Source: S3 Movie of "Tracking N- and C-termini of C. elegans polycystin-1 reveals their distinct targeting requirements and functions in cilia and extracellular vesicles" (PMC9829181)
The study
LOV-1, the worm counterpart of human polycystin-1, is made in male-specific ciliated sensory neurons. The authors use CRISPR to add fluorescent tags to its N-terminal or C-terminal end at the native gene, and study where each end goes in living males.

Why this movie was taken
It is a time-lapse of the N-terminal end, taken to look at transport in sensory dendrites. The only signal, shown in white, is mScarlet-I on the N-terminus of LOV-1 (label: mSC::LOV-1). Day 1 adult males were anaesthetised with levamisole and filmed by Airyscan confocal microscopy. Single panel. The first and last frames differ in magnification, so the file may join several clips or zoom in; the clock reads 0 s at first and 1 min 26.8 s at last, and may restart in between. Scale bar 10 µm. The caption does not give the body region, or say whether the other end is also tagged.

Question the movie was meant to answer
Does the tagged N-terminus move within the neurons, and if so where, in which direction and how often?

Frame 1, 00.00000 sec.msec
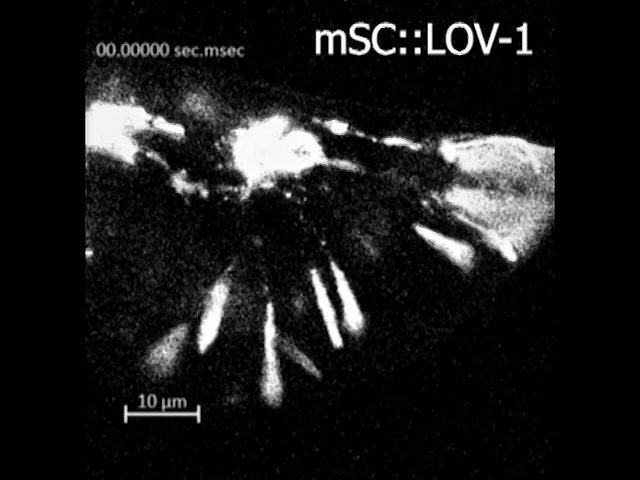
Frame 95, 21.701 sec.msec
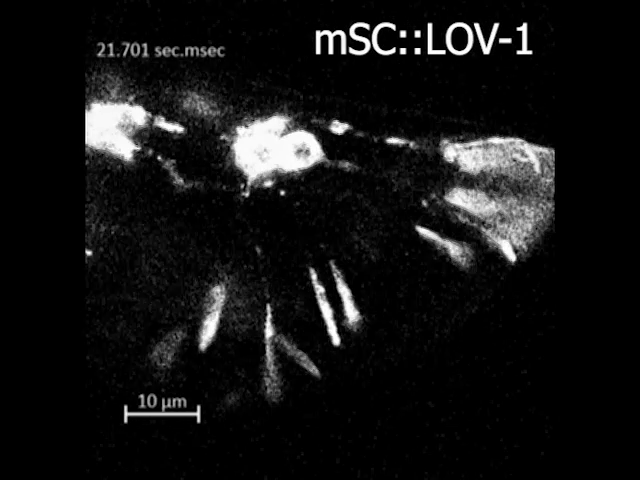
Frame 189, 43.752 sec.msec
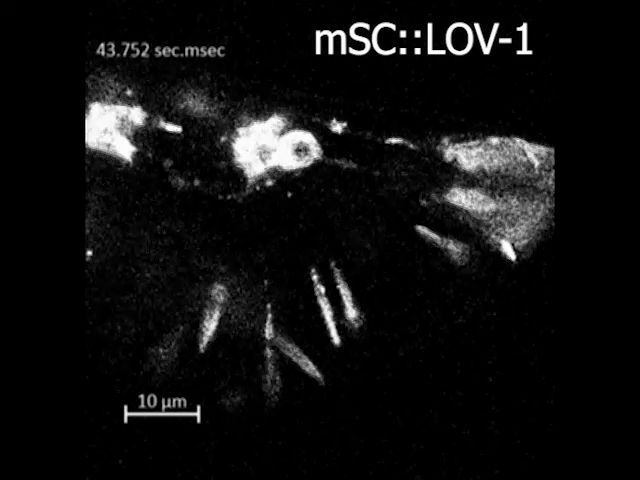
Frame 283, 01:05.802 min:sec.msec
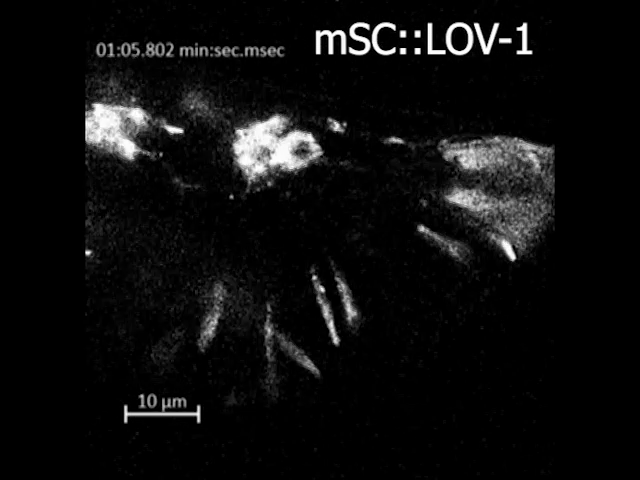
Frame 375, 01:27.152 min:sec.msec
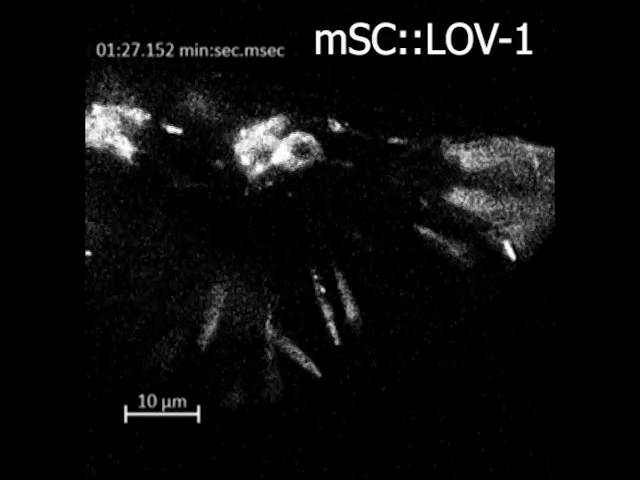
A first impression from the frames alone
Speed asymmetry flips between the ray dendrite and the arc. Seen and measured in the notes: in the middle ray's dendrite, carriers move slowly toward the somata (about 0.5-0.6 µm/s) and fast away (about 1 µm/s). On the arc, runs toward the larger somata are mostly fast (0.8-1.2 µm/s), and runs away are mostly slow (0.2-0.5 µm/s). There are exceptions, such as a 0.9 µm/s outward run at 70-74 s and a backing-up carrier at 0.5 µm/s. Inference: if one motor is always fast and another slow, the arc's microtubules would be oriented opposite to the ray dendrite relative to the larger somata. The simplest way to get this is that the arc belongs to the anterior somata, so that running toward the larger group is outward for that neuron. Alternatively, the arc could be an axon with the other polarity. Traffic speed could then reveal which cell a process belongs to.

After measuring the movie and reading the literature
Fast means outward in both ray-neuron processes
In one worm male, carriers of the polycystin LOV-1 seem to swap their fast direction between two nerve processes, but most likely only because distance was measured from the wrong cell bodies: in both processes fast is probably outward, towards the sensory ending.

Three tests that would settle this are missing. No carrier could be followed from the arc into a ray, and single-neuron labelling and microtubule polarity cannot be had from these movies. Everything measured in the main movie comes from one male.

What is seen: in the middle ray LOV-1 carriers go fast away from the cell bodies and slowly towards them, while on the arc the fast direction is towards the larger somata. On the arc, hand-listed runs refitted to the image gave medians of 0.94 µm/s towards the larger somata (n=10) and 0.32 away (n=12); towards was faster in 108 of 120 pairs (p=0.0017, descriptive, because some runs share a carrier). An automatic search agreed. The middle ray is thin: two outward runs at 0.94 and 1.07 against four inward at 0.25-0.56 (p=0.13), and its automatic speeds overlap.

What is inferred: a flip requires the arc to belong to the larger somata, and it probably belongs to the anterior ones. In S2, 44 of 44 moving detections (roughly 15 carriers by eye, one male) on similarly placed strands run from the anterior towards the larger somata, as expected for dendrites carrying the C-terminal form. In S1 one carrier wanders along the arc, and its path matches Fig 2D, where anterior-ward phases are labelled retrograde; the text cites figure and movie together, but the match is mine. Fig 1F draws such dendrites, and Fig 2A shows a process of this course. Measured from the anterior somata, fast is outward in both places, as the paper's pooled data show (Fig 4E and S8).

What speaks against: with that assignment the S1 carrier went inward at up to 0.60 and outward at only 0.23 µm/s, so the asymmetry repeated in 0 of 2 other movies, S2 having no return traffic to test. The arc has fast-inward and slow-outward exceptions. An axon of the larger somata, or mixed strands, is not excluded, as the somata hide the route.

So the reader's preferred assignment is supported but unproven. The wider idea, that speed reveals which cell owns a process, is weak: distributions overlap in the paper, and S1 contradicts it. Motors and polarity are untested; minus-end-out dendrites are known in other worm neurons. Nothing new remains beyond one arc beside one ray.

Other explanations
(a) The arc is an axon or other process of the larger somata with the opposite microtubule polarity: about 8%. It predicts the same fast direction. Against: 44 of 44 S2 detections would be running into the cell body, and the paper labels the S1 carrier as dendritic. The hidden route keeps it possible.
(b) Mixed strands, an anterior dendrite beside a process of the larger somata: about 7%. At least two strands exist and would fit the exceptions in a check.
Separate question, whether the asymmetry is real: chance or selection of runs is unlikely on the arc (108 of 120 pairs, and the automatic search agrees), but not excluded in the middle ray (p=0.13, overlapping automatic speeds). One animal only.
Drift, splice or repeated frames: unlikely, since both directions appear in the same kymographs.

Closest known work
Nearest: PMC9829181 (source paper, opened): same protein, movie and speed asymmetry, pooled over dendrites. Left as new: only the side-by-side of one arc and one ray in one male, which the pooled result already predicts once the soma is assigned.
PMC3591006 (passages opened): C. elegans DA9 and PHC dendrites normally minus-end-out, axons plus-end-out, using EBP-2 and tagged motors; different neurons, no cargo-speed test of process identity in the passages read.
PMC9714909 (passages opened): EBP-2 polarity in PVD, PHC and URX; no RnB neurons in the passages read.
PMC5746200 (abstract opening only): opposite microtubule orientations in dendrites bias transport; not worm ray neurons.

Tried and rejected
Following a carrier from arc to right ray or middle ray: none could be followed; a nearly stationary spot lies between arc and right ray, and timings at the two ends of the middle-ray gap gave no match. Right-ray automatic search (8 outward, median 1.00; 10 inward, median 0.43): many detections lie in the first 15 s where bleaching is strong, so not relied on. One hand-listed right-ray run failed the contrast cut. S2 ray L: 1 outward (0.50), 2 inward (0.45, 0.65), too few and no asymmetry; S2 ray R: 11 outward, median 0.90, 1 inward at 0.25. S1 upper strand too noisy.

